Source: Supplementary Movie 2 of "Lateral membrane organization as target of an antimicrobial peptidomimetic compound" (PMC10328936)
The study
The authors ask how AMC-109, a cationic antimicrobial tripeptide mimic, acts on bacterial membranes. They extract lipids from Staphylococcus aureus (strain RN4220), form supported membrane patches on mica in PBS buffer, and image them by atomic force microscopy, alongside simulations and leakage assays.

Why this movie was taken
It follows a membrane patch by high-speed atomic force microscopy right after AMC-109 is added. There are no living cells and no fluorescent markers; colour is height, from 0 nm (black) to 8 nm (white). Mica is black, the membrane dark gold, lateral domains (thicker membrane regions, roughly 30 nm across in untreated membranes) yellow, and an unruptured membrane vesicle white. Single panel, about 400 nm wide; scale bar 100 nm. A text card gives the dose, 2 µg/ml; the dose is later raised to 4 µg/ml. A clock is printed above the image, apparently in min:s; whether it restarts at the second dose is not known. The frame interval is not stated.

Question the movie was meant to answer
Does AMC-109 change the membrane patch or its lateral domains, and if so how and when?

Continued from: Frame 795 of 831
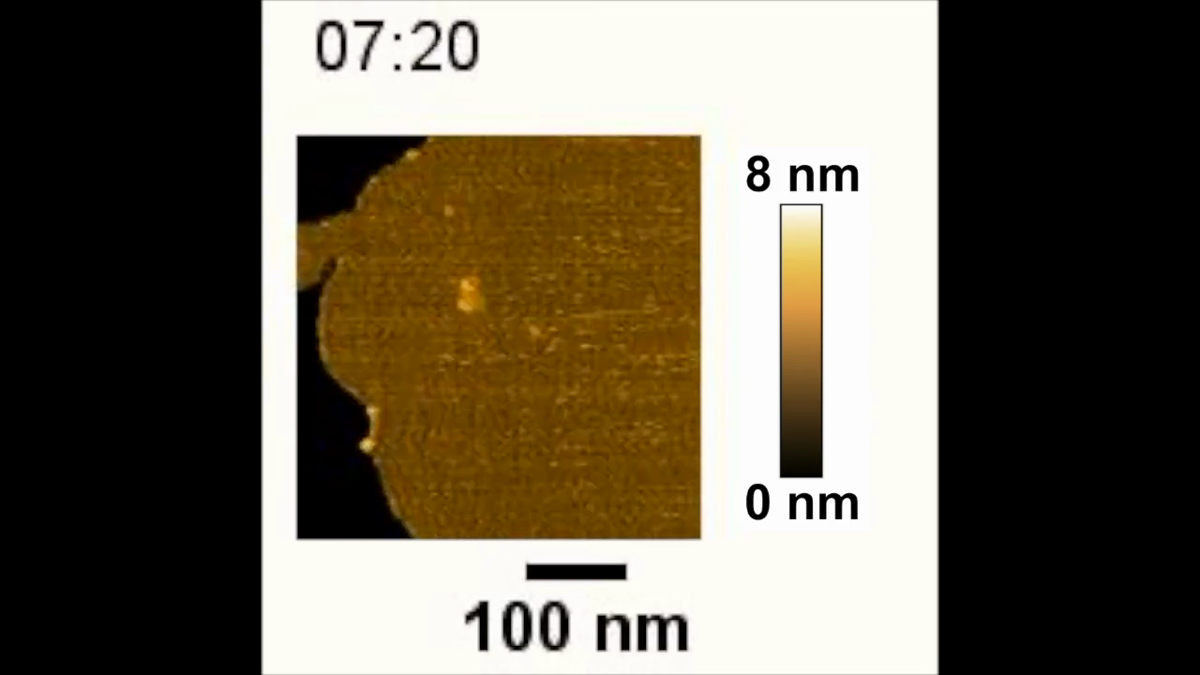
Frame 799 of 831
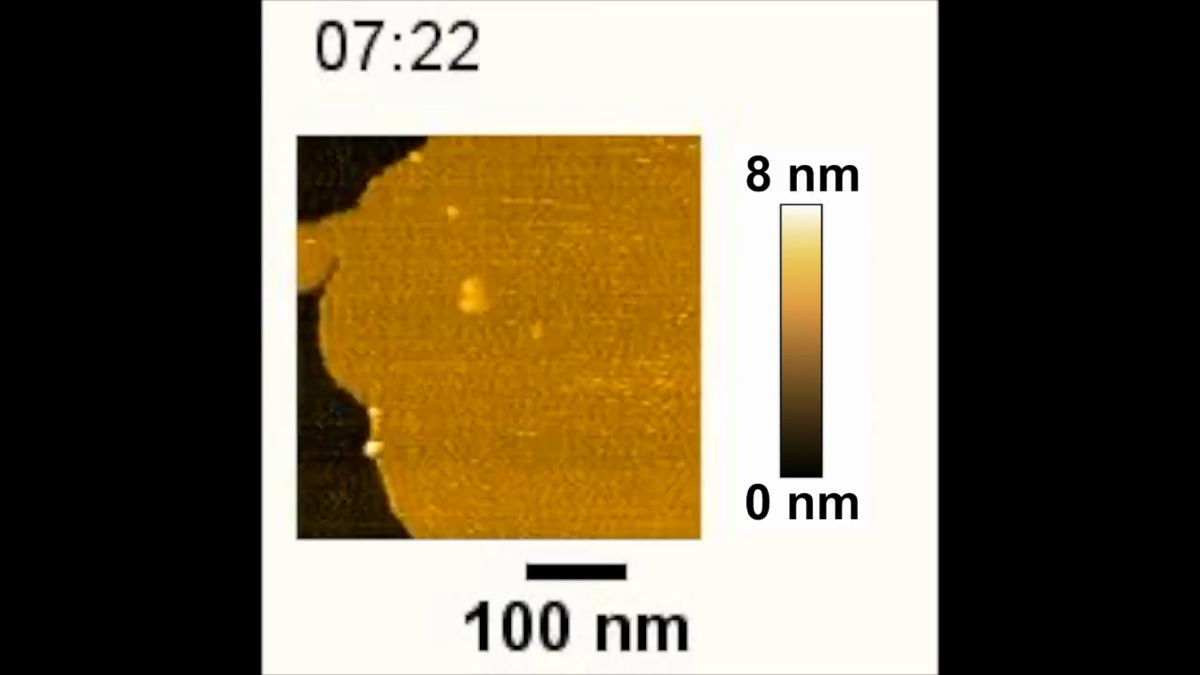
The merged bilayers stay joined two seconds later, so the neck is a stable bridge and not a passing contact. Its free edge has barely moved. The cleft beside it looks shallower at 07:22, but this scan has a raised baseline and a slit this narrow may be too tight for the probe to reach bare mica, so it does not show the two rims zipping together.

The last thick lipids show no clear further loss. The larger island measures about 30 by 39 nm, slightly smaller than before but within scan variation, so any mixing since 07:14 is slight. The small island is again a compact spot, roughly 10 by 18 nm, in the same place relative to its neighbour, which strengthens the idea that a little ordered lipid, or a drug–lipid cluster, resists dissolving. The vesicle remnant also persists.

The membrane did not thicken, because the mica rises with it. On this more level scan the thin bilayer stands about 3.2 nm above mica, confirming that it is well below its height under the first dose. No hole opens.

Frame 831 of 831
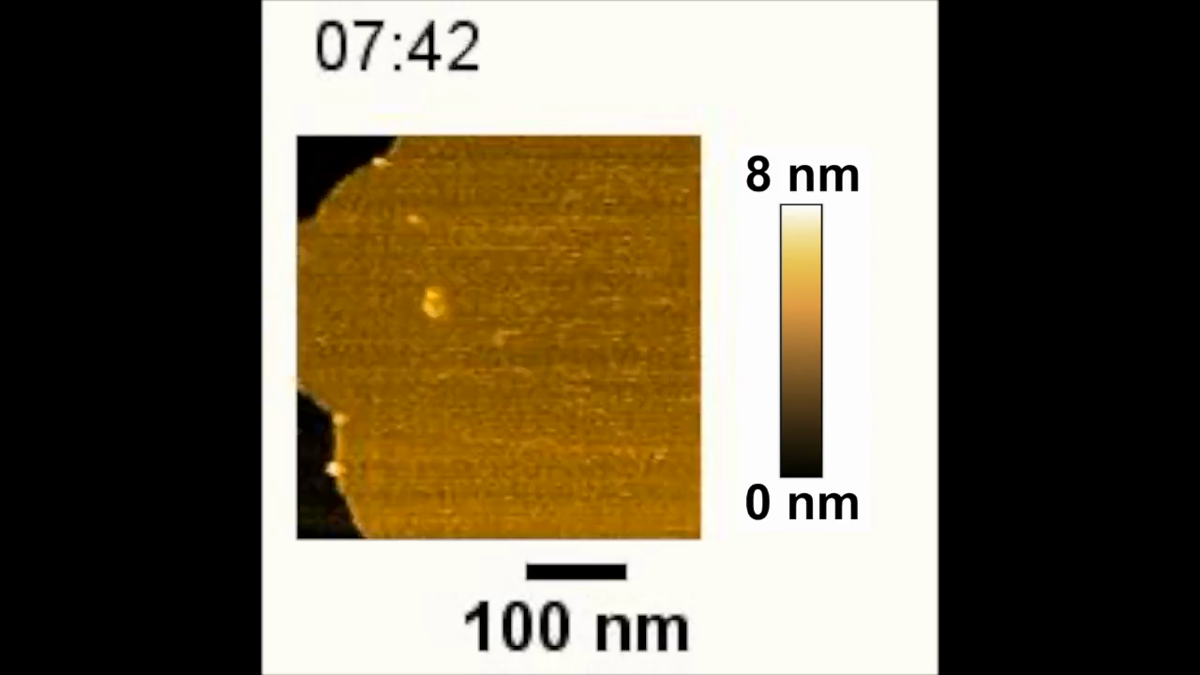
The two bilayers finish closing their contact: the cleft is still open at 07:28, shallower at 07:30 and gone by 07:32, with continuous membrane in its place. Lipids at the facing edges probably rejoined to remove costly exposed rim. The contact then drifts out of view, so later changes there are unknown.

The larger island ends somewhat smaller, about 25 by 35 nm, and looks two-lobed in several scans, a modest loss at most. The small island fades to a faint smear at 07:42, and the vesicle remnant persists as a spot.

Across the movie, most of the thick domains disappeared while the bilayer stayed free of visible holes, spread, and thinned from just over 4 nm to about 3.2 nm. This fits AMC-109 inserting among the lipids and making them mix, without bulk stripping or rupture. Without an untreated recording here, the drug's role and the second dose's contribution remain inferred.

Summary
*S. aureus* lipids form a bilayer patch in which lipids that pack well together sort into thicker domains. AMC-109, cationic and hydrophobic, probably binds the anionic headgroups, wedges among the lipids and makes mixing more favourable. At 00:12 at 2 µg/ml, the domains were already gathered in a raft, unlike the scattered domains of untreated patches. A rim vesicle grew from about 25 to 70 nm by 00:56. The raft lost its rim-side margin from about 01:26, clearly by 01:52. A separate island vanished by 02:32, and by about 03:16 the raft was a lobed strip, roughly a third of its 02:08 area.

After the 4 µg/ml label (03:30), loss continued without clear acceleration, and the strip split by about 04:32. From about 05:04 the bilayer spread over mica and thinned, from about 4.1 nm at 02:08 to 3.8 nm at 05:00 and 3.2 nm at 07:22. The vesicle drained mostly between 05:26 and 05:48. The patch fused with a small neighbouring bilayer by 07:16, and their cleft closed by 07:32. At 07:42 a small thick island and fainter remnants remained. No resolvable hole opened in any readable scan.

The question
The movie answers most of it. Lateral domains largely disappear while the bilayer stays continuous: compare 01:40 (frame 265), 03:32 (439), 06:18 (699) and 07:42 (831). Sustained loss starts at the rim and is strongest between 02:08 and about 03:16, before the higher dose is labelled. Spreading and thinning come later, about a minute and a half after that label. Together they fit drug inserting into the bilayer and dissolving domains, not detergent-like stripping or rupture. The same group's untreated patch keeps its domains, but for only 17 seconds, and their patch treated with the disinfectant BAK also loses its domains and expands. No untreated patch was filmed this long, the dose effects cannot be separated, drug arrival is not visible, and small or brief pores could be missed.

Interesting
1. Spreading does not need the vesicle. The rim advanced before the vesicle's fast loss, and the neighbouring bilayer, with no vesicle in view, grew by about 30 percent while height fell by about a fifth. Area and height changing oppositely suggests drug-driven widening. The timing is clear, the cause inferred; a drug film on mica or a harder-pressing probe could exaggerate the thinning. Track area and height in isolated patches with and without drug, and label vesicle lipids to follow their transfer.

2. The raft's domains touched without fusing (clearest at 02:08). Charge repulsion or membrane bending might keep them apart. I am fairly sure of the packing, not the cause. Vary salt or lysyl-phosphatidylglycerol content and measure domain fusion and survival during treatment.

3. One compact island outlasted most thick lipid, with a fainter trace beside it. It could be enriched in tightly packing lipids or be a drug–lipid cluster. Carotenoids are a weaker candidate, because RN4220 comes from a poorly pigmented lineage (PMC7007678). Persistence is well supported; composition is a guess. Compare lipids from a pigmented strain, use labelled AMC-109 to test for drug enrichment, and image for longer to see whether the remnants eventually dissolve.

